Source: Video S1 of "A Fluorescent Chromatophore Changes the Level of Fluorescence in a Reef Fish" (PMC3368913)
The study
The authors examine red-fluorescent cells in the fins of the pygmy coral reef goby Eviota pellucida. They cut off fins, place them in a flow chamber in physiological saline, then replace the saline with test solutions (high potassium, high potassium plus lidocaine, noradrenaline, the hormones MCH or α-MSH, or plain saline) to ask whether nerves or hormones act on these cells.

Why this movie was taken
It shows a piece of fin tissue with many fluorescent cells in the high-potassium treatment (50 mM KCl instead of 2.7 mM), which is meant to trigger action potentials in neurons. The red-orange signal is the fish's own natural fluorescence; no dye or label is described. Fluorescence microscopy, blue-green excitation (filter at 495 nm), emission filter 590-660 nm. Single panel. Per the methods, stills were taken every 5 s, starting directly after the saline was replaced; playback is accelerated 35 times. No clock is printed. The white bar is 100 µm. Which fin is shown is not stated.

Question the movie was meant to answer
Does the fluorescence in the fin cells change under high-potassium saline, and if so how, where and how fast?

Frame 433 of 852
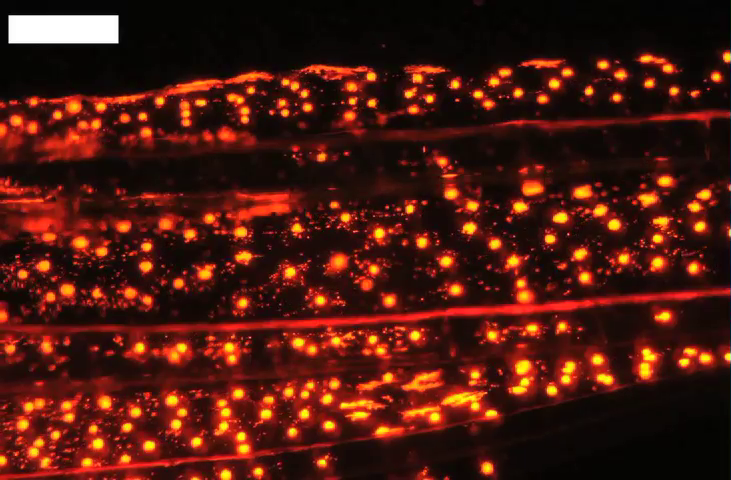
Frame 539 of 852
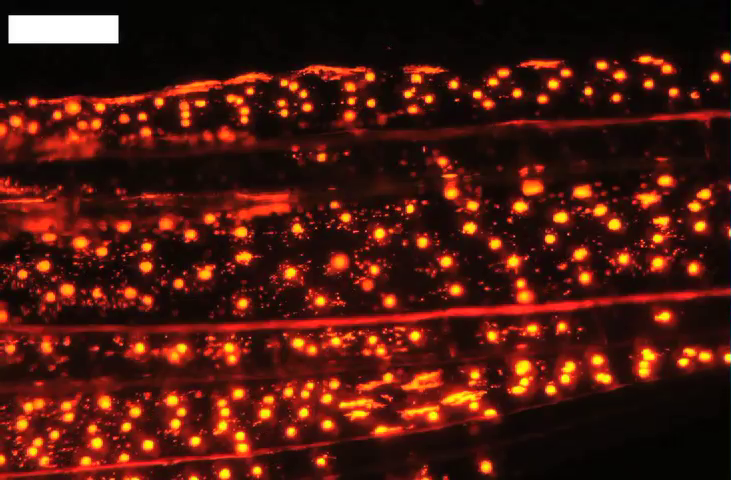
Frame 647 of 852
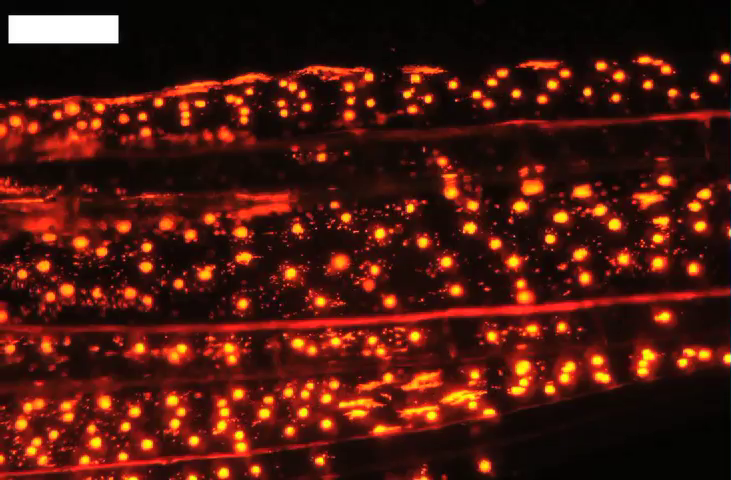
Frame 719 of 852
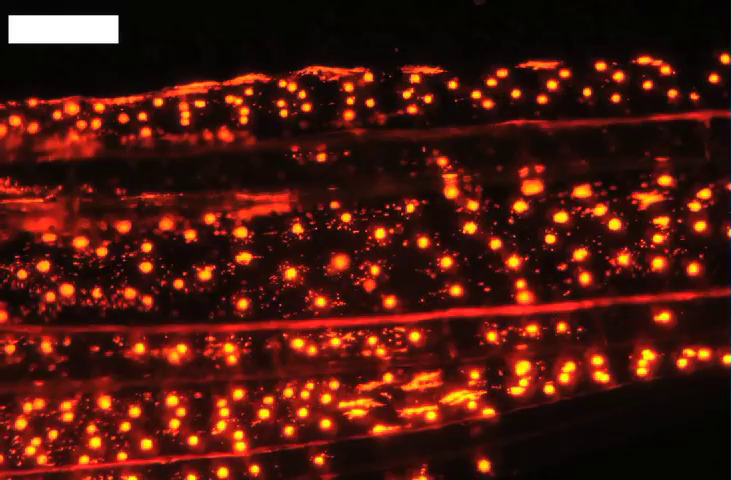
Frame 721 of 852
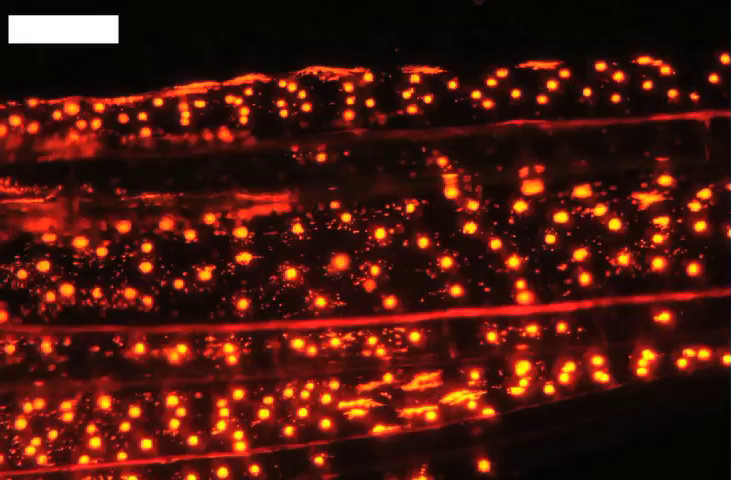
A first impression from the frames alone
A single chromatophore re-disperses its pigment while its neighbours stay aggregated in the same high-potassium bath. Seen: the cell packs to a compact centre, then from about frame 433 slowly regrows lit projections and by frame 843 is a jagged, part-filled star among rounded neighbours. Known from other work: pigment transport in fish chromatophores is bidirectional and set by second messengers such as cAMP. Inference: cells only tens of micrometres apart share the bath, so reversal is decided per cell, by local transmitter depletion, receptor desensitisation or a dispersing input. The outward movement is much slower than the inward sweep, which suggests a fading inward drive rather than a strong outward signal.

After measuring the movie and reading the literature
One pigment cell re-spreads twice while neighbours stay packed
In one goby fin bathed in high-potassium saline, nearly all glowing skin cells pull their fluorescent granules into a ball and keep them there, but one cell packs, spreads, packs again and then slowly spreads once more, the first time together with one neighbour.

The cause of this event is untested: no nerve, calcium, cAMP, wash or added-transmitter data exist, and the only other movie is out of focus late on. What follows is what one movie shows, for 1 of 210 cells.

Raising potassium makes nerves in a cut goby fin release transmitter, and the fluorescent cells haul their granules to the centre. Almost every cell packs and stays packed. One cell beside the upper ray does not.

Its bright body grows from 138 to 197 pixels between frames 385 and 843, while the median cell is flat (0.98) and its twelve nearest neighbours lie between 0.88 and 1.17. As arms lengthen, its centre dims more than in any other cell, as outward movement of granules predicts. Focus change is the main worry: fine detail declines slightly, and two of six neighbours brighten by 18-25% at a high threshold. They do not grow arms, and in Video S2, where focus really drifts, five of six tracked cells enlarge together. Two other apparent growers are ray-edge images; one crowded cell is unresolved and one edge cell was not inspected.

The first reader missed an earlier cycle. The same cell had packed by frames 141-161, spread to 187-191 pixels by 213-229, and returned to 125 by 289. One cell about 24 um away made the same early excursion (116, 163, 116 pixels) and then stayed packed. Both spreads of the target ended at the same left and right limits. However, the late pixels do not preferentially fill its original dispersed outline, so retracing of old tracks is not shown.

This changes the interpretation. A locally decided reversal is supported, in two cells once and in one cell later. Simple fading of the inward drive is not enough, because the cell nearly re-packed after its first spread. Fluctuating local nerve input would fit the pair; depletion, desensitisation or shuttling inside the cell could fit the slow solitary spread. These are guesses. Light-driven dispersal is known in tilapia, but all cells here were lit.

The paper does not report it: its text describes one-way aggregation, its still series follows a cell inward and its bars average area before and after. A sister study on the triplefin iris also averages. That granule position is a two-way balance is established, so this is a new case of a known kind. Older work on pulsing fish pigment cells, recalled but not retrieved, may make it more ordinary. It is real, but small.

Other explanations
1. Focus shift (about 4%): fine detail declines (right patch 234 to 189; middle 285 to 209), and two neighbours brighten at the higher threshold; but arms with a dimming core are not blur, and real defocus in S2 enlarges cells together.
2. Second cell or ray-edge refraction (about 4%): the 1.39x rise in clipped signal allows it, but it would not dim the core or reach the same limits twice. Refraction does explain (451,193) and (532,190).
3. Drift, codec or clipping (about 2%): drift f385-843 under 0.7 px; codec jumps every 120 frames do not match the smooth growth.
If the movement is real, the causes below are untested guesses:
4. Depletion or desensitisation (about 30%): fits the slow late spread, not the earlier cycle.
5. Fluctuating local nerve drive or a co-released dispersing signal (about 35%): fits the paired first spread.
6. Shuttling or oscillation inside the cell (about 20%): two unequal excursions show no rhythm.
7. Excitation light (about 10%): 500 nm light disperses tilapia melanophores, but every cell here was lit.
8. Dying cell (about 5%): it still makes organised arms.

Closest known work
Nearest opened: PMC3368913 (source): same cells and bath, one-way aggregation, dispersal only with alpha-MSH. Left as new: one cell that re-spreads twice within the high-K+ bath.
PMC3734035 (opened, passages): tilapia melanophores shuttle granules under light, erythrophores disperse under middle/long wavelengths. Same: granule position is a moving balance. Differs: light stimulus, no K+.
PMC3898096 (opened, passages): KCl on the triplefin iris, melanosomes aggregate, curves averaged over the iris for 450 s; no single-cell reversal in passages read. It renames the goby Eviota atriventris.
PMC4365489 (opened, passages): sand goby, noradrenaline and MCH aggregation; cells near the lens slower; regional, not cell by cell.
PMC3925314 and PMC9813866 (opened; my keywords gave no match; only abstract openings seen): tilapia erythrophore light responses; weak adrenaline response in koi.
Leads from memory, not tested: pulsing squirrelfish erythrophores, barium-induced melanophore pulsation, purine co-release. Searches did not retrieve them.

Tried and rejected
Late re-spreader screen of 210 cells: three candidates besides the target, two judged ray-edge images and one unresolved; (716,76), top by radius of gyration, not inspected. A fringe of never-packing cells at the lower edge is spread in frame 1 and stays spread, so not reversal. Retracing of frame-1 tracks did NOT support the reading: new late pixels lie in originally dispersed area no more than the surround (69% against 86% at red>150; 34% against 71% at red>200; 14% against 60% at red>235), though alignment to early frames is rough. Overlap with the f213 footprint is 20 of 65 (31%) against 12% of the ring: suggestive only; most late pixels are new. Conservation of total intensity not testable because red is clipped.

